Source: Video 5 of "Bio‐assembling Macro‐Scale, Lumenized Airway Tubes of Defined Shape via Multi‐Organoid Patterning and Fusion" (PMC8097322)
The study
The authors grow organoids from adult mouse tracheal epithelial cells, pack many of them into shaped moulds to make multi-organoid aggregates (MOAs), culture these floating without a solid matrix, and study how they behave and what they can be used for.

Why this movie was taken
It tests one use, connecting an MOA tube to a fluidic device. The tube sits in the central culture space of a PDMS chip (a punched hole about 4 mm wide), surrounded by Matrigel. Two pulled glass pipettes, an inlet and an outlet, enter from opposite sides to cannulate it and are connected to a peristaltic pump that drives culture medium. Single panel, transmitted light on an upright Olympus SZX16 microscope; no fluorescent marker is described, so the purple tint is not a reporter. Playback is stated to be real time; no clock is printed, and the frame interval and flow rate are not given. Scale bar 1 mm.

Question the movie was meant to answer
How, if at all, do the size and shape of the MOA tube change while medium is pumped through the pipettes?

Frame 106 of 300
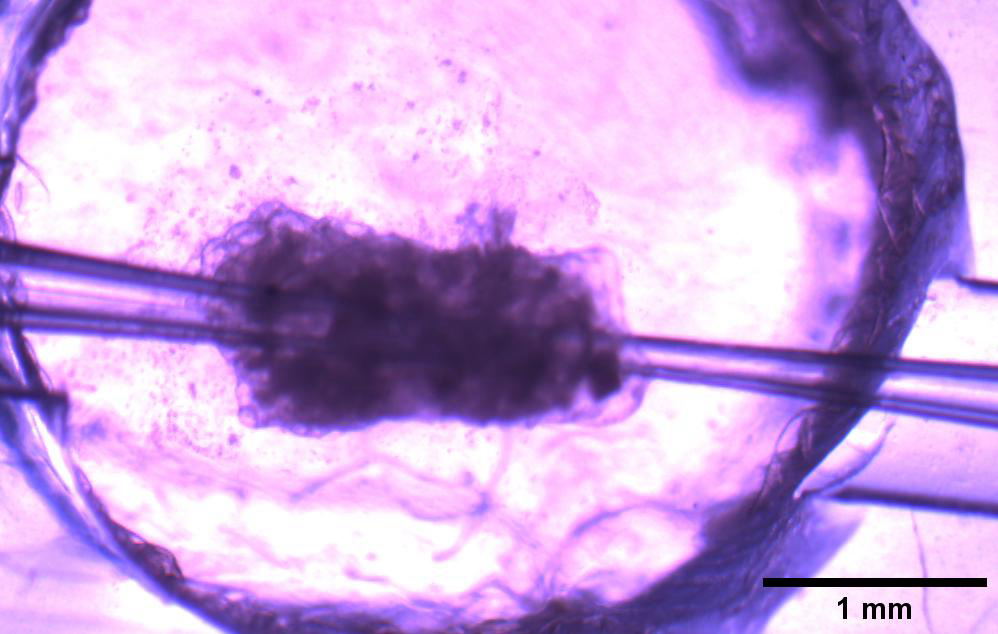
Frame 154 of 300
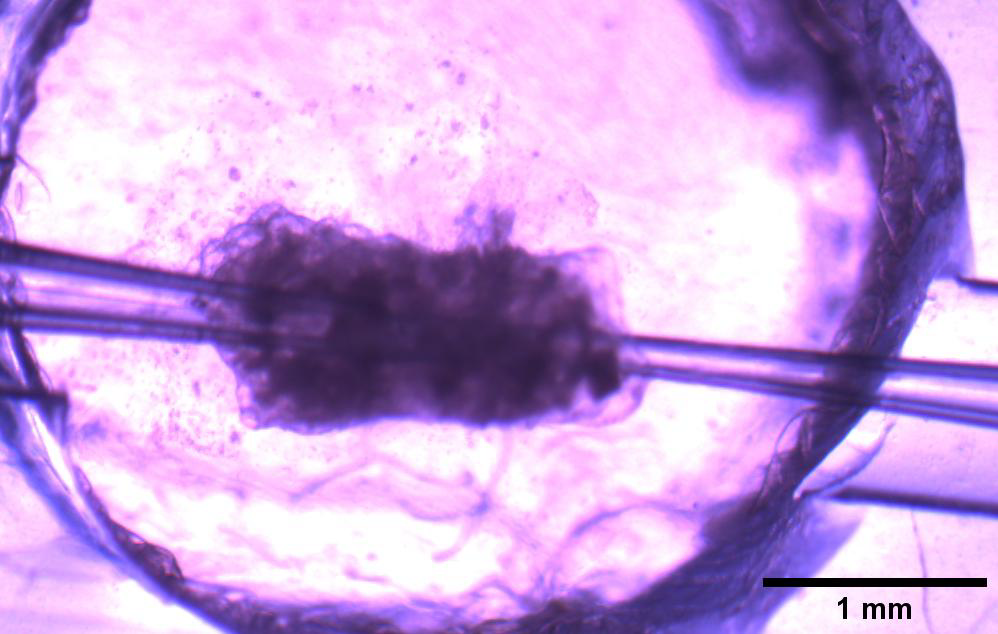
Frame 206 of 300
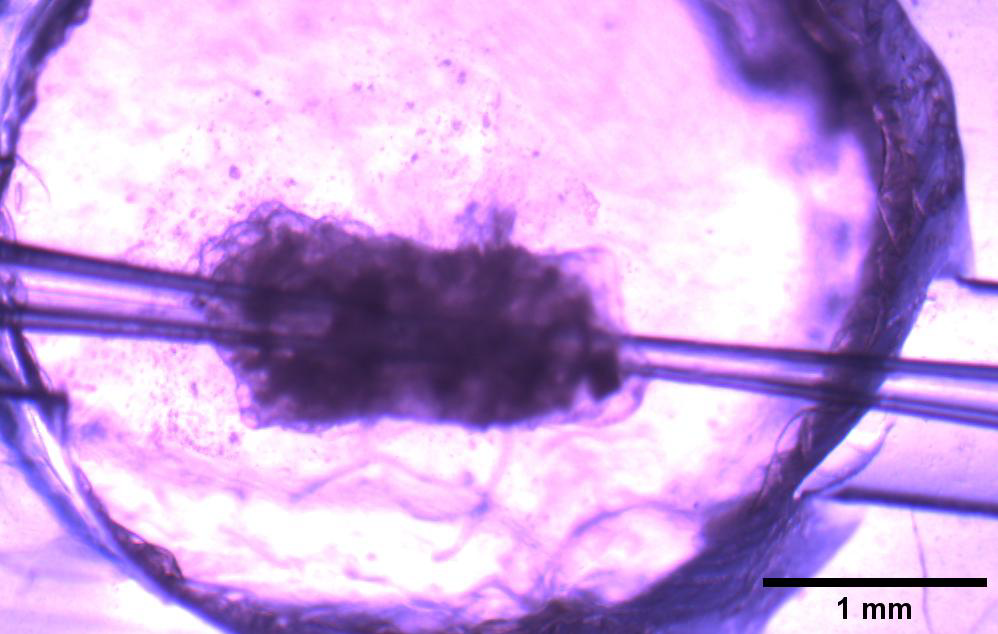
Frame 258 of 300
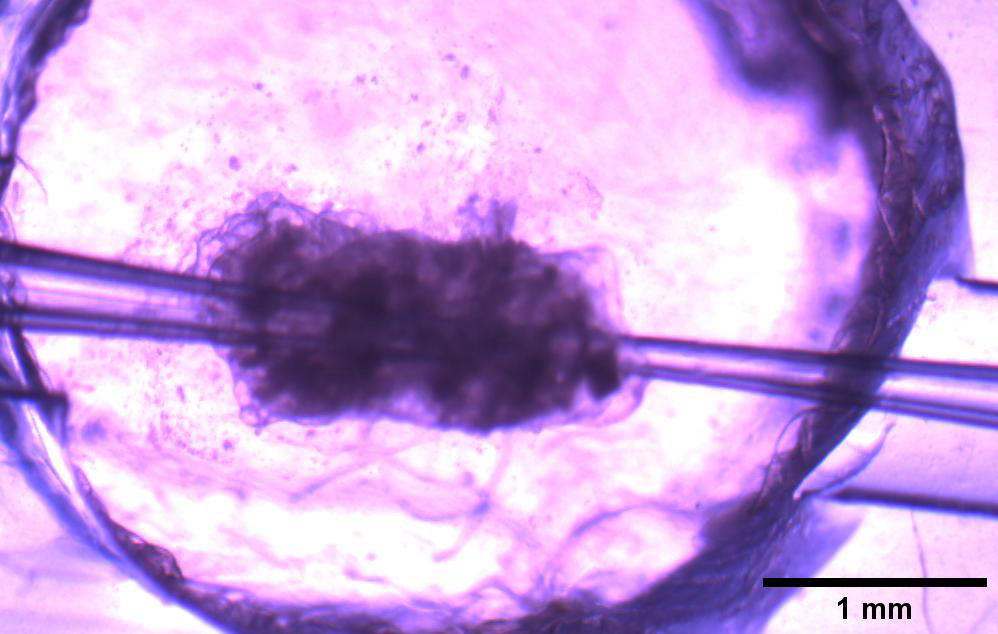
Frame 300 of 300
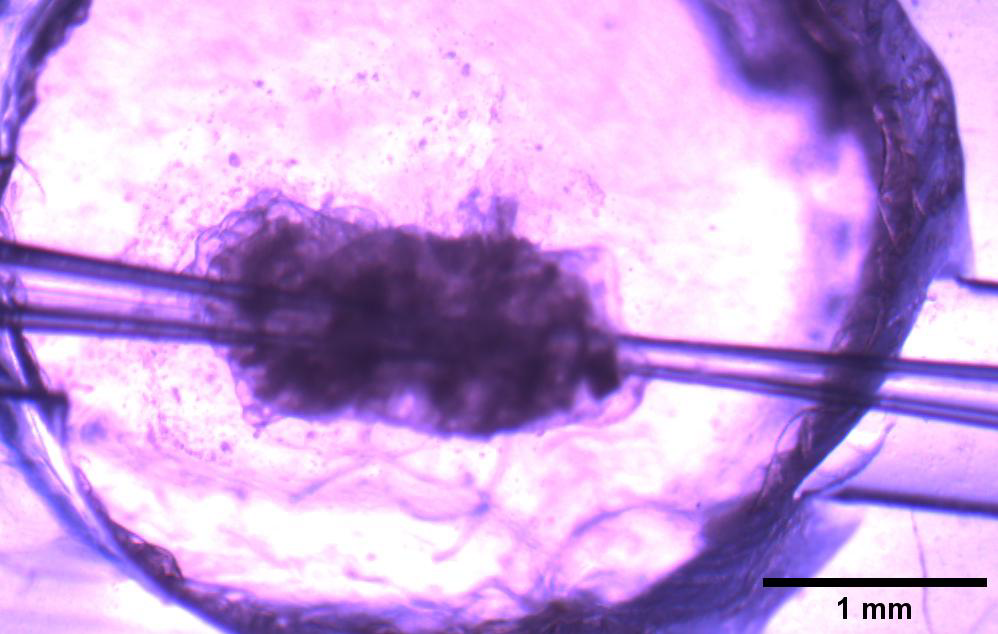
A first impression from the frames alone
Large openings of the failing flank seem to fall on every third pump pulse. Full openings noted at frames 208, 224 and 271 are 16 and 47 frames apart, about 3 and 9 pulses at 5.2 frames per pulse. The tallest earlier kymograph tips, near frames 146, 161, 177 and 193, appear to continue the same spacing. The weak pulses noted near 182 and 203 fall between them. Frame 240, another predicted strong pulse, shows the tufted flank well out while the opposite flank stays notched. Simple sampling of a 5.2-frame cycle should favour a repeat near 26 frames rather than 15.6. A pump head with one stronger roller in each three-roller sequence could explain the pattern: the fold opens only when the strongest stroke passes its pop-out pressure, and later not even then. A subharmonic response of the buckled wall itself is a less likely alternative. Tip heights were judged by eye, and the pump's roller count is unknown.

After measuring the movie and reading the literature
Every third pump stroke opens the tube more
In this one movie an airway-tissue tube fed by a peristaltic pump swells more on every third stroke, and late on only some of those strokes push its collapsing side open; the rhythm probably comes from the pump rather than the tissue, but pressure was not recorded.

The tests that would prove the cause (inlet pressure, faster frames, another roller count, a second perfused tube) cannot be run here. One test I could run went against a threshold: the upper flank moved no further on the three opening pulses than on eleven closed ones (p=0.55). All counts below are pulses in one tube.

The graded rhythm is real. The tube, fed through glass pipettes, swells once per 5.216 frames. Every third pulse is the largest by area in 15 of 16 cases by one measure and 14 of 16 by another. At frames 146-271 grouping by threes explains 82% of area variation and 68% in the failing flank. Noise put through the same detrending does not reproduce this, nor does resampling one identical pulse at the true frame times.

The stronger wording, that full openings fall on every third pulse, is only partly right. From 203 to 276 the flank opened at 208 and 224 and partly at 271: 3 of 5 third-class pulses and 0 of 10 others. Pulses 240 and 255 were predicted and stayed shut. Earlier, pulse 198, of another class, opened as far as 208.

The source is probably the pump or its tubing. By area the same class already leads before the flank fails (5 of 6), and keeps its phase through failure (9 of 9). The lower flank alone is less clear early (3 of 6), and upper-flank peak height loses the pattern later. The paper's Figure 5a(iii) area curve fits frames 17-71 (r=0.973), and its inflow curve is about 3.4% higher on the same pulses (p=0.039 with 11 pulses, 0.061 with 10). That curve is coarse, hand-digitised, and not explained in the Methods. Peristaltic pumps normally have two or three rollers, but this pump's rollers cannot be counted. One strong roller in three is inference.

A wall-made subharmonic is less likely because the area rhythm precedes the failure, but unrecorded pressure leaves it open. A pop-open threshold rests on three events. It is also weakened because 271 opened at a lower total area than 240, which did not. Flanks sharing the volume could mask a stronger stroke.

The paper plots the early part without comment and does not plot the failure. The nearest paper opened on pumps describes pulses from roller release, not one stroke in three. No other opened movie is pumped. Verdict: real rhythm, most likely from the apparatus; the selective opening of the flank is suggestive only.

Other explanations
1. Frame-sampling alias: under 2%. Template resampling R2=0.002; mod-5 R2 0.06. Phase alone does explain some variance (area R2 0.51 to 0.58 at 146-272; 0.55 to 0.71 after 206), but class adds more (to 0.92 and 0.90).
2. Period-3 subharmonic made by the buckled wall: about 8%. Against: same phase before the failure in area and upper flank, and weak match in published inflow. For: pressure unrecorded, and the lower flank's own pattern is clearest during failure.
3. Other loop effects (outlet obstruction, bubble, tubing): about 10%. Early bubbles are visible in supplied frame 9; an exact three-pulse lock is an awkward fit. Untested.
4. Active tissue contraction: about 1%; nothing supports it.
5. Pressure threshold ('pop-open') of the fold, on top of the rhythm: about 25%. For: a gap between 14.0 and 22.1 px (3 events only). Against: upper-flank excursion is no larger on the 3 opening pulses (33.1, 31.0, 26.7 px) than on the 11 closed ones (mean 32.0, p=0.55; rho with lower flank -0.08), and 271 opened with less total area than 240, which stayed shut (82,641 vs 83,915 px). Volume sharing between flanks may hide a stronger stroke.

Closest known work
Nearest opened: PMC8097322 (source), same movie; plots early area and inflow, does not comment on the third-pulse pattern. Left as new: the measured mod-3 rhythm through the failure, and 3 late openings confined to that class.
PMC8885866 (opened, passages): three-roller hose pump; roller release causes the pulsation. No unequal rollers or tissue in passages read.
PMC8619085 (opened, passages): peristaltic pumps normally have two or three rollers and cause flow oscillation; hemodialysis needle.
PMC10222968 (opened, passages): 3D-printed peristaltic pump for chips, pressure pulses recorded; no third-pulse effect in passages read.
PMC8779378 (opened, passages): capillary-perfused intestinal organoids with cyclic size change (about 1.7% strain); pressure pump, no collapsing flank in passages read.
PMC10250313, PMC12246029 (seen in search only, not opened): pressure buckling of collapsible tubes.
Searches covered open PMC titles and abstracts only.

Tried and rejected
Sampling alias: rejected. Mod 2, 4, 5 grouping: little variance for area at 146-271. Detrending as the cause: rejected by noise simulations with the same detrending. Unequal pulse timing: partial (fall time R2 0.37, width 0.28, rise 0.19), so timing may also vary by class. Opening pulses stronger on the upper flank: negative. Blended frames: many frames resemble mixtures of neighbours; motion blur and stillness give the same, no conclusion. Background and gel brightness: pulse with the tube, so not independent pressure gauges. Roller count from photo: unresolved. Failed call: OpenCV absent.

